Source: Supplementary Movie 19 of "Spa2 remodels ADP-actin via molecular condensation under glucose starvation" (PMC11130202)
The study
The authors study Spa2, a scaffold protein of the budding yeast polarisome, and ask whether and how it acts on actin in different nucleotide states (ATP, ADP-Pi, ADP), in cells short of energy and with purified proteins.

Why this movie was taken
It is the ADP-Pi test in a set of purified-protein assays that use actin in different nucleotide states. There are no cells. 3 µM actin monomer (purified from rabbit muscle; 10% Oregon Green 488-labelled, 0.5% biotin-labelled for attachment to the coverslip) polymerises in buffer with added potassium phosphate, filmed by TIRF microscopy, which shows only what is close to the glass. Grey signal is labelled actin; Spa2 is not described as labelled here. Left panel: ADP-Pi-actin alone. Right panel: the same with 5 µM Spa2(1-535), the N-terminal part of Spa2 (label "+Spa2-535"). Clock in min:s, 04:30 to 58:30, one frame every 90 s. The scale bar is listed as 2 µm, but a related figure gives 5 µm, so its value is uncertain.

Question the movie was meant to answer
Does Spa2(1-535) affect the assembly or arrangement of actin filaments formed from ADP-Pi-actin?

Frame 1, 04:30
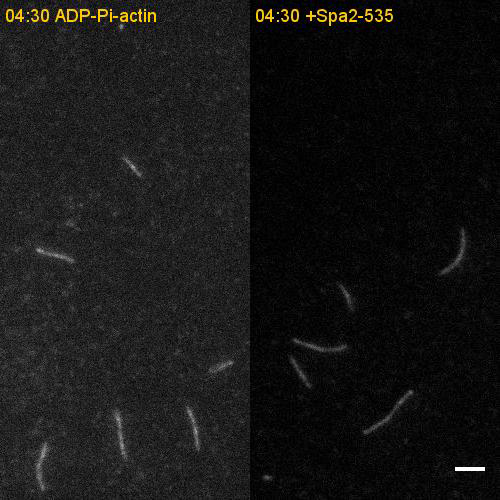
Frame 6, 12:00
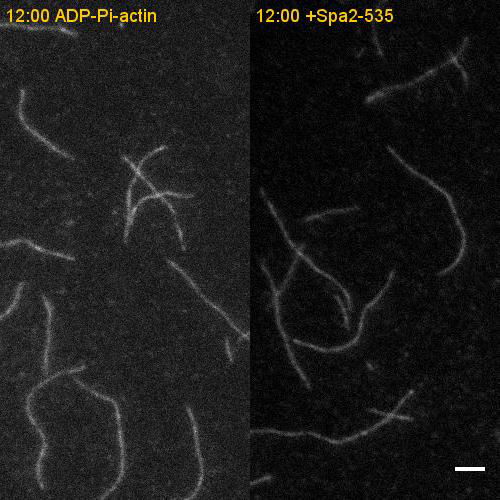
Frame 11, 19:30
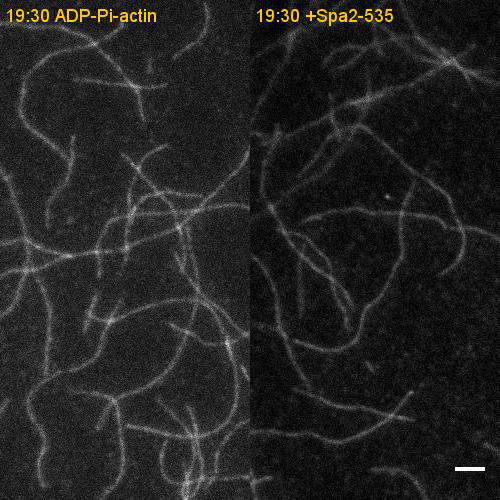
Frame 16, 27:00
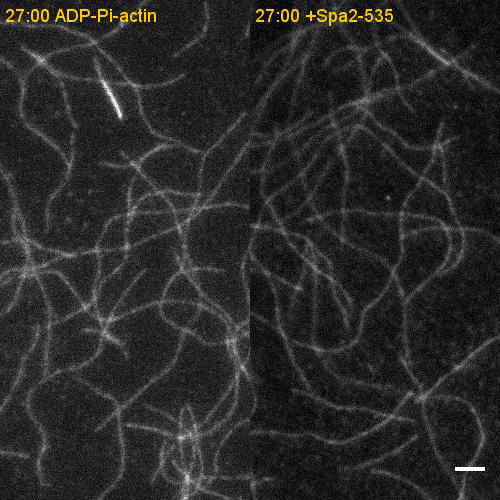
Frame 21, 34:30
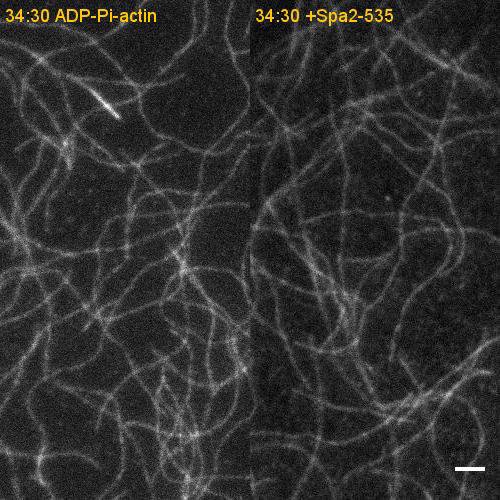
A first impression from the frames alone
Growing ends stop abruptly and stay stopped while neighbours keep elongating. Seen: the arc's leading tip advances from 09:00 to 12:00, adds little by 13:30, then stays in almost the same place to about 28:30. The second filament's tip advances at about the usual rate from 15:00 to 18:00, passes the old filament's end, then stays put to about 28:30. In both, the opposite end was already fixed, so the stopped end is the one that had been growing, probably the barbed end. Other tips nearby grow throughout, so monomer has not run out. The notes' rates come from tips that kept moving, so 'equal rates' may hide a difference in how often ends pause. Possible causes are a tether at the tip, photodamaged labelled subunits, trace capping protein, or a tip lifting out of the TIRF layer. Lifting alone does not easily explain an unchanged visible end for about 10 minutes.

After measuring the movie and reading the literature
Some growing actin filament ends stop for minutes
In a film of purified actin, 6 of 9 hand-picked growing filament ends stopped for at least three minutes while neighbours kept growing; pauses like this are already known from this kind of assay, and the film cannot show what causes them.

The decisive tests of cause (less laser, no biotin, varied tether density, a cap marker) cannot be run on these files, and the one tether test that could be run was neutral. What follows is therefore firm on the stop and weak on its cause.

Actin filaments lengthen mainly at one end. The first reader saw two ends in the actin-alone panel stop while others grew. Both stops are there. The arc's tip slowed from about 20 px per 90 s to 9 and 2 px, then read x 201-203 in frames 13, 14 and 16-21, to 34:30. The second filament's tip reached y 133 at 18:00 and read 133-134 in frames 11-13 and 15; by eye it stays to 28:30. Readings in other frames were spoiled by crossing filaments or a dim spot and are listed in the details. Another filament advanced 20-30 px per frame meanwhile, and an extra front later ran along the arc and past its stopped tip.

Such stops are common in these data: 6 of 9 hand-picked ends in actin alone and 2 of 10 with Spa2 stood still for at least three frames. In Movie 14, filmed every 5 s, 1 of 5 actin-alone filaments grew and then stopped sharply, 2 never grew and 2 kept growing.

Lifting off the glass does not easily explain the named stops: the second tip has 80-89% of its shaft's brightness, inside the 68-114% seen at growing tips. Two other stopped ends, at (122,268) and (103,345), gain more length than one interval of growth allows, so lifting, landing or annealing remains possible there. The second tip wobbles only 0.2 px, but shafts of stopped and growing filaments are just as still, so this does not show a tether at the tip. I put surface sticking at about 45%, because the sample is biotin-tethered under methylcellulose and the literature links pausing to tethers, and trace capping or a damaged end subunit at about 30%.

The paper's supplement shows this movie as stills and plots mean elongation for a related assay, with fast ends traced for 2 min. I found no mention of pauses. The phenomenon is known: PMC4375888 describes occasional barbed-end pauses in TIRF, their dependence on tethers and earlier reports treated as artefacts. The reader's caution about mean rates is fair. A lower stop frequency with Spa2 is a hint from one non-blind field per condition, not a result.

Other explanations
Trace capping protein or a damaged terminal subunit, about 30%. For: sharp long stops, 2 filaments in Movie 14 that never grow. Against: nothing identifies a cap; two stopped ends later look continuous with more filament.
Photodamage, about 10%. For: labelled actin under laser. Against: the arc stopped by the seventh or eighth displayed frame, while Movie 14 ends grow through about 50 exposures; laser dose per frame is unknown.
Tip lifting out of the TIRF layer, about 10% for the two named ends. Tip-to-shaft brightness: second filament 0.80-0.89, arc 0.92 at frame 7 (later frames contaminated); growing control tips 0.68-1.14, so stopped tips are not unusually dim. A sharp drop beyond the tip also argues against lifting. For the (122,268) end the ratio is 0.69-0.85, within the control range but low, and a gain of 30 px or more follows in one interval; the (103,345) end (1.01-1.15) is followed by a loop far longer than one interval's growth. Lifting, landing, overlap or annealing stays open for these two.
Pointed end, about 5%: against, these ends had advanced fast with the opposite ends fixed.
Global monomer exhaustion is ruled out by growing neighbours.

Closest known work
PMC4375888 (Crevenna 2015, opened). Same: single filaments in TIRF, constant barbed-end growth with occasional pauses; pausing rises with density of some tethers; free barbed ends grow continuously. It cites Kuhn & Pollard 2005 and Fujiwara 2007 for earlier pauses attributed to artefacts. Differs: protein tethers and ATP monomers, here biotin tethers and ADP-Pi-actin. Left as new: only that minutes-long stops occur in this particular ADP-Pi preparation.
PMC1305141 and PMC1888569 (ids guessed from memory for the two earlier papers): not in the open collection, not read.
PMC10216264 (opened by search, no match for pauses or methylcellulose).
PMC11117073 (abstract only): IQGAP1 pauses barbed ends; no such protein is added here.

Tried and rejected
Repeated frames and drift as the cause. Monomer exhaustion. A whole-panel halt at 13:30: four ends stop near frame 7, but others grow through it. Stops only in actin alone: rejected, 2 of 10 with Spa2. Tip stillness as proof of a tip tether: rejected, shafts are equally still. My earlier figure of 81-99% tip brightness for the second filament was wrong; it is 80-89%.

